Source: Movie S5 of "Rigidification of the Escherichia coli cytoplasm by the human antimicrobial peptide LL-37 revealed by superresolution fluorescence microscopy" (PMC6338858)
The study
The authors use live single-cell fluorescence microscopy and particle tracking to ask how the human cationic antimicrobial peptide LL-37 affects components of the Escherichia coli cytoplasm, including the chromosomal DNA, ribosomes and proteins.

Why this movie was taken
It follows one chromosomal locus, Right2, at a higher peptide dose than in the main experiments: 8 µM LL-37, twice the minimum inhibitory concentration. Left panel: phase contrast, showing the cell outlines. Right panel: ParB-GFP fluorescence, shown in grey. ParB-GFP polymerises at a parS site engineered near Right2, so a bright spot marks that locus; a cell may have several. In the main experiments, cells are plated in a microfluidic chamber and the peptide is flowed in with growth medium. Here LL-37 treatment begins at t = 0. One frame every 12 s, 50 ms exposure. The printed clock runs from -10.0 to 19.8 min, so the first 10 min are before treatment; the caption gives a duration of 20 min. No scale bar is given.

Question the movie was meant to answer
Do the cells and the ParB-GFP signal (its position, movement, shape and brightness) change after 8 µM LL-37 is added, and is the response the same in every cell?

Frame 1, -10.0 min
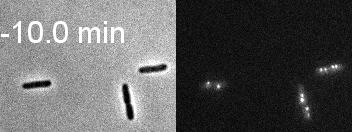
These are *E. coli* cells growing normally before any peptide arrives, each carrying a chromosome that is being copied and segregated as the cell elongates. ParB-GFP loads at parS and spreads onto neighbouring DNA, so each spot reports one copy of Right2, or sister copies too close to resolve; the fainter glow along the cell is probably unbound ParB-GFP. In other work on healthy *E. coli*, such loci jiggle subdiffusively, driven by thermal motion and by ATP-dependent activity in a crowded cytoplasm.

The three rods are at different cell-cycle stages. The isolated cell has two separated spots, so Right2 has already been duplicated. Its upper neighbour has two close pairs, fitting four copies from overlapping replication rounds. The lower cell is pinched near its middle, with spots on both sides of the constriction, so its chromosomes have been shared between two future daughters about to divide. All three are dark and sharply outlined in phase contrast, which indicates dense, intact cytoplasm.

LL-37 is polycationic: it must cross the lipopolysaccharide-rich outer membrane and then the cytoplasmic membrane before it can bind polyanions such as DNA and ribosomes. The experiment asks whether that entry alters locus motion or ParB-GFP itself, and whether these cells respond together.

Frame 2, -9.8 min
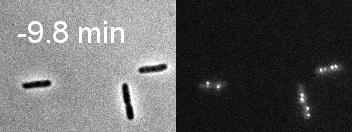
The untreated cells did not visibly change over these 12 s: the rods keep their length, outline and density, as expected when *E. coli* needs tens of minutes to double. The Right2 copies stay in the same order along each cell, with shifts too small to separate from localisation noise by eye. That fits a locus tethered within a compacted nucleoid, which samples only a small neighbourhood on this timescale.

Individual ParB-GFP spots do vary in intensity: the one nearest the lower end of the pinched cell looks sharper, while one inner spot in the upper neighbour looks dimmer. With a 50 ms exposure, this probably reflects loci wandering slightly in depth, plus photon noise, rather than ParB loading or unloading. This flicker is the baseline that any peptide effect on brightness must exceed.

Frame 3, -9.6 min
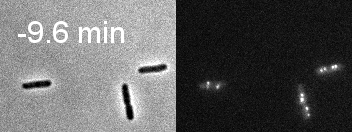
The cells are still in steady, untreated growth, and neither their outlines nor their density changed over these 12 s. The pinched cell has not separated, as expected, since *E. coli* septation takes many minutes.

The Right2 copies keep their number and order. The inner spot that had dimmed in the upper neighbour is visible again, restoring its two close pairs, while the spot nearest the lower end of the pinched cell has lost its brief sharpness. Reversal within one frame supports the earlier reading that this flicker is mostly loci moving in depth plus photon noise; loss of a ParB-GFP cluster or of a DNA copy would not be expected to reverse so fast, although some exchange of ParB with the unbound pool cannot be excluded. The spacing within pairs shifts only slightly, consistent with neighbouring copies jiggling locally rather than being actively pulled apart.

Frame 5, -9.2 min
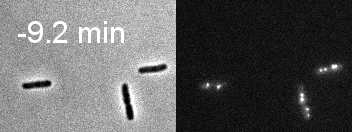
The cells are still growing untreated, and over these 24 s the visible activity is the local jiggling of neighbouring Right2 copies. In the upper neighbour, the pair nearer the right pole has drawn together into one brighter, barely resolved ParB-GFP spot, while its other pair stays distinct. Two overlapping clusters would look brighter without any extra ParB loading, so this probably reflects sister loci wandering within the resolution limit rather than a DNA copy being lost. The pinched cell keeps spots on both sides of its constriction.

In the isolated cell, the left-hand focus was stretched and faintly double across the cell's width, and is now more compact. It may therefore hold two unresolved sister copies, so my earlier reading of two spots sets only a minimum copy number. Motion across the short axis fits a locus free to explore locally within the nucleoid.

The rods' outlines and density are unchanged, so spot merging and separation belong to the pre-peptide baseline.

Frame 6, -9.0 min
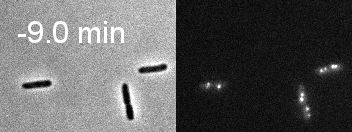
The cells remain in untreated growth, and the Right2 copies keep jiggling over short distances without net movement along the rods. In the upper neighbour, the ParB-GFP pair nearer the right pole, which had merged into one brighter spot, is partly resolved again into two dimmer ones. This return within 12 s supports the reading that two copies had overlapped within the resolution limit, rather than one being lost or extra ParB loading. It also suggests the pair moves reversibly and is not yet being steadily pulled apart.

In the pinched cell, the spot nearest the lower end is fainter and more diffuse while the other three keep their places, a change within the earlier flicker and probably due to movement in depth plus noise. The isolated cell keeps two separated foci, and all three rods keep their dark, sharp outlines, as expected for intact cytoplasm before LL-37.

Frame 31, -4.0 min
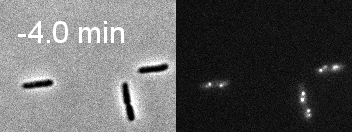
Over these five minutes the untreated cells visibly grew: the rods lengthened by roughly 4-7%, which on average would fit a doubling time of about an hour. Elongation levelled off in the last half minute, too short a pause to interpret yet. In the lower cell the constriction persists and looks a little crisper, but its width is unchanged within resolution and the daughters have not separated. Septal closure, normally driven by FtsZ-directed wall synthesis, is therefore too slow to see here.

The Right2 copies are carried along with this growth and keep their overall arrangement. In the dividing cell each future daughter retains two ParB-GFP foci; the distance between the two pairs has widened slightly, while spacing within the lower pair has narrowed. The upper neighbour's pair nearer the right pole is again mostly merged, so five minutes has not produced lasting separation of these copies. In the isolated cell the right-hand focus has been elongated over the last several frames, possibly two unresolved sisters.

Growth and bright foci thus continue through most of this interval, giving a baseline for judging any arrest.

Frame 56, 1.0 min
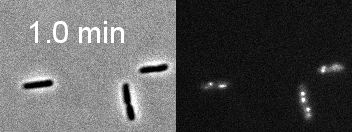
LL-37 has been present for about a minute, but the cells had already stopped elongating before the clock reached zero. The upper neighbour and the dividing cell shortened by about 6% and 3% between -4 and -1 min and have since held, while the isolated cell stayed the same length. Because all three stopped together, a shared cause such as a disturbance of medium or temperature is likely, with slow focus drift perhaps exaggerating the shortening; by this clock LL-37 cannot be the cause unless some arrived early.

Right2 copies keep their broad order. In the upper neighbour, the pair nearer the right pole had already become a dim, diffuse patch by about -3 min, while the other pair looks more merged. The dividing cell's lowest focus is also fuzzier. These changes precede treatment too, so depth, focus or an early disturbance could explain them.

The dividing cell's ParB-GFP signal flickered between about -2.4 and -1 min, jumping by about a third for one frame and dipping, while its neighbours stayed steady; the cause is unknown. It is now rising slightly again, mainly in the diffuse signal. All three rods remain dark, so gross loss of cytoplasm or lysis has not occurred, and there is no clear freezing of the loci.

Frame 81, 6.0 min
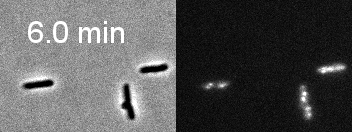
LL-37 has now visibly affected these cells, but unequally. The dividing cell responded first: its diffuse ParB-GFP rose gradually from about 1 to 3 min, lifting the whole-cell signal by about a quarter, while its foci stayed distinct. At about 2.8 min its constriction began to fill and widen, and from about 3.5 min a dark bulge grew out on one side, reaching nearly full size by 5-6 min. The bulge contains faint ParB-GFP, so it is probably a bleb of cytoplasm escaping at a weakened septum rather than adhering material. This rod also shortened by about 4-5%. In other work LL-37 attacks septating *E. coli* earlier, and cell shrinkage accompanies membrane permeabilisation (PMC5509375).

The upper neighbour changed abruptly: between 3.2 and 3.4 min its ParB-GFP rose by about half and flooded the gap between its two groups of foci, leaving patchy signal along nearly the whole rod. Release of ParB from parS could spread the signal, but the higher total needs another cause, such as altered GFP emission. The isolated cell keeps foci on both sides and is as long as at 1.0 min, whereas growth like that before treatment would have added about 5%. All the rods remain dark, arguing against gross lysis. Locus motion has slowed little so far in the dividing cell.

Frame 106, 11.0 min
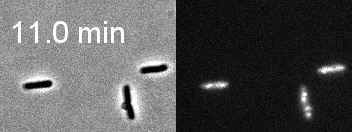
The isolated cell has now undergone the change its upper neighbour showed at 3.4 min: between 7.0 and 7.2 min its ParB-GFP jumped by about half, and its groups of foci gave way to bright, patchy signal along most of the rod. Only then did this rod begin to shorten, by about 5% so far. In other work, shrinkage of this kind accompanies permeabilisation of the cytoplasmic membrane (PMC5509375), so the step probably marks that breach, reached at different times in the two cells. The dividing cell's signal, which had risen earlier, did not change at that moment, so a general illumination change is unlikely. ParB leaving parS could spread the signal, but the extra brightness still needs another cause, such as altered GFP emission.

The dividing cell keeps distinct foci, and from about 7 min they have almost stopped moving: their displacements over a minute are several times smaller than before treatment. This fits a stiffened nucleoid or lost ATP-driven motion. The rod shortened by a further 4-5%. Its septal bulge keeps much the same outline but has become paler, and its faint ParB-GFP has declined, so the presumed bleb has probably lost contents. All the rods stay dark and retain ParB-GFP, so permeabilisation has not emptied them.

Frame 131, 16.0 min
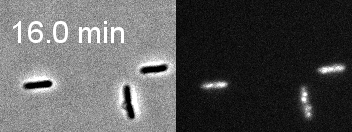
The cells have settled into an arrested state: over five minutes none of the rods has lengthened, though pre-treatment growth would have added about 5%, and the constricted cell has not separated. The isolated cell's shortening has slowed to about 2%, and the other two rods have lost only about 1%, so most water and turgor loss is probably over.

In the isolated cell and its upper neighbour, the patchy ParB-GFP keeps almost exactly the same pattern from minute to minute, with little or no dimming. Freely diffusing protein would even out along a bacterium within seconds, so most of this signal is probably bound or trapped. Polycationic LL-37 could do this by linking DNA, ribosomes and acidic proteins into a stiffer network, although ordinary ParB binding to DNA could also maintain patches.

The dividing cell still has distinct Right2 foci in nearly fixed positions over a raised diffuse signal, so its response remains different in form at 16 min. Its lower focus nearer the septum is somewhat dimmer, perhaps through slow ParB release. The septal bulge has faded to a pale outline and holds little ParB-GFP. All the rods remain dark, with no sign of lysis.

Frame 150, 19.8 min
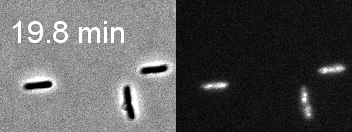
The cells remain arrested almost 20 min after LL-37 arrived: none has lengthened since 16.0 min, and the constricted cell is still joined, with the pale remnant of its septal bulge. All three stay dark and retain ParB-GFP, so the arrest has not involved visible lysis.

The patchy ParB-GFP in the isolated cell and its upper neighbour holds nearly the same pattern over these four minutes, the upper neighbour dimming slightly. Before treatment, neighbouring foci merged and separated within 12-24 s and the pattern drifted over two minutes; now it hardly changes in that time. This near-immobility fits a cytoplasm and nucleoid stiffened by LL-37 crosslinking polyanions, but lost ATP-driven agitation could contribute, and locus motion alone cannot separate the two.

The dividing cell still shows Right2 foci in the same order. Its diffuse signal has faded a little while the foci have largely held, probably through bleaching or slow loss of unbound ParB-GFP. It brightened gradually and kept foci, whereas the others brightened in one abrupt step and lost them. Growth arrest and near-immobile ParB-GFP are therefore shared, but the timing and form of the ParB-GFP response differ between cells.

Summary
ParB-GFP clusters on DNA around parS, so each focus reports one or more copies of Right2. Before treatment, the rods lengthened by 4-7% between -9.0 and -4.0 min, and neighbouring foci merged and separated within 12-24 s, consistent with local locus motion. All three cells stopped elongating at about -4.4 min, and two shortened slightly before the clock reached zero, so the start of arrest cannot safely be credited to peptide.

After LL-37, the dividing cell responded first. Its diffuse ParB-GFP rose gradually from about 1 to 3 min, its constriction filled at about 2.8 min, and a septal bulge grew until about 6 min and then paled. Its upper neighbour brightened by about half between 3.2 and 3.4 min, and the isolated cell by about half between 7.0 and 7.2 min; both lost distinct foci. The rods ended about 8-14% shorter than at -4.0 min but stayed dark and did not visibly lyse. In other work, LL-37 attacks septating cells earlier, and membrane permeabilisation coincides with shrinkage (PMC5509375); here, entry and binding to DNA, ribosomes and proteins are inferred.

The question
Largely answered for these three cells: the cells and ParB-GFP changed, and the response was not the same in every cell. Lasting growth arrest and final shortening were shared. Two cells replaced their foci with bright, patchy signal in an abrupt step, at 3.4 and 7.2 min. The dividing cell brightened earlier and gradually, by about a third in all, and kept foci to 19.8 min.

Motion also changed. From about 7 min the dividing cell's foci moved several times less over a minute than before treatment, and in the other two cells the patches became nearly fixed after brightening. This shows restricted motion, not its cause. In the paper's 4 µM movie of one cell, a membrane-impermeant DNA dye entered at about 2 min as the cell shrank by more than a tenth; ParB-GFP rose gradually and the foci remained but became nearly immobile. The dividing cell's response resembles that one. With three cells and no mock-treated control, this movie shows that responses differ, not how often.

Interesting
1. Two cells brightened within one or two frames. In the isolated cell shortening began only at this step, so it probably marks breach of the cytoplasmic membrane, with ParB redistribution. Redistribution alone should not raise total signal, so altered GFP emission is a guess. Test: image a membrane-impermeant DNA dye with ParB-GFP in these cells, and use unfused GFP and a pH sensor.

2. The dividing cell responded first, bulged at the septum, yet kept its foci. Faint ParB-GFP inside the bulge favours escaping cytoplasm over adhering material. Early local leakage may make the whole-cell response gradual, but this rests on one cell. Test: follow many cells with FtsZ, periplasmic and membrane markers.

3. Elongation stopped in all three cells about four minutes before the stated treatment, and the dividing cell's signal flickered between -2.4 and -1 min. A medium or temperature disturbance, early peptide or focus drift could contribute. Test: repeat with mock injection and a tracer dye that times peptide arrival, tracking inert cytoplasmic particles to separate stiffening from lost ATP-driven motion.

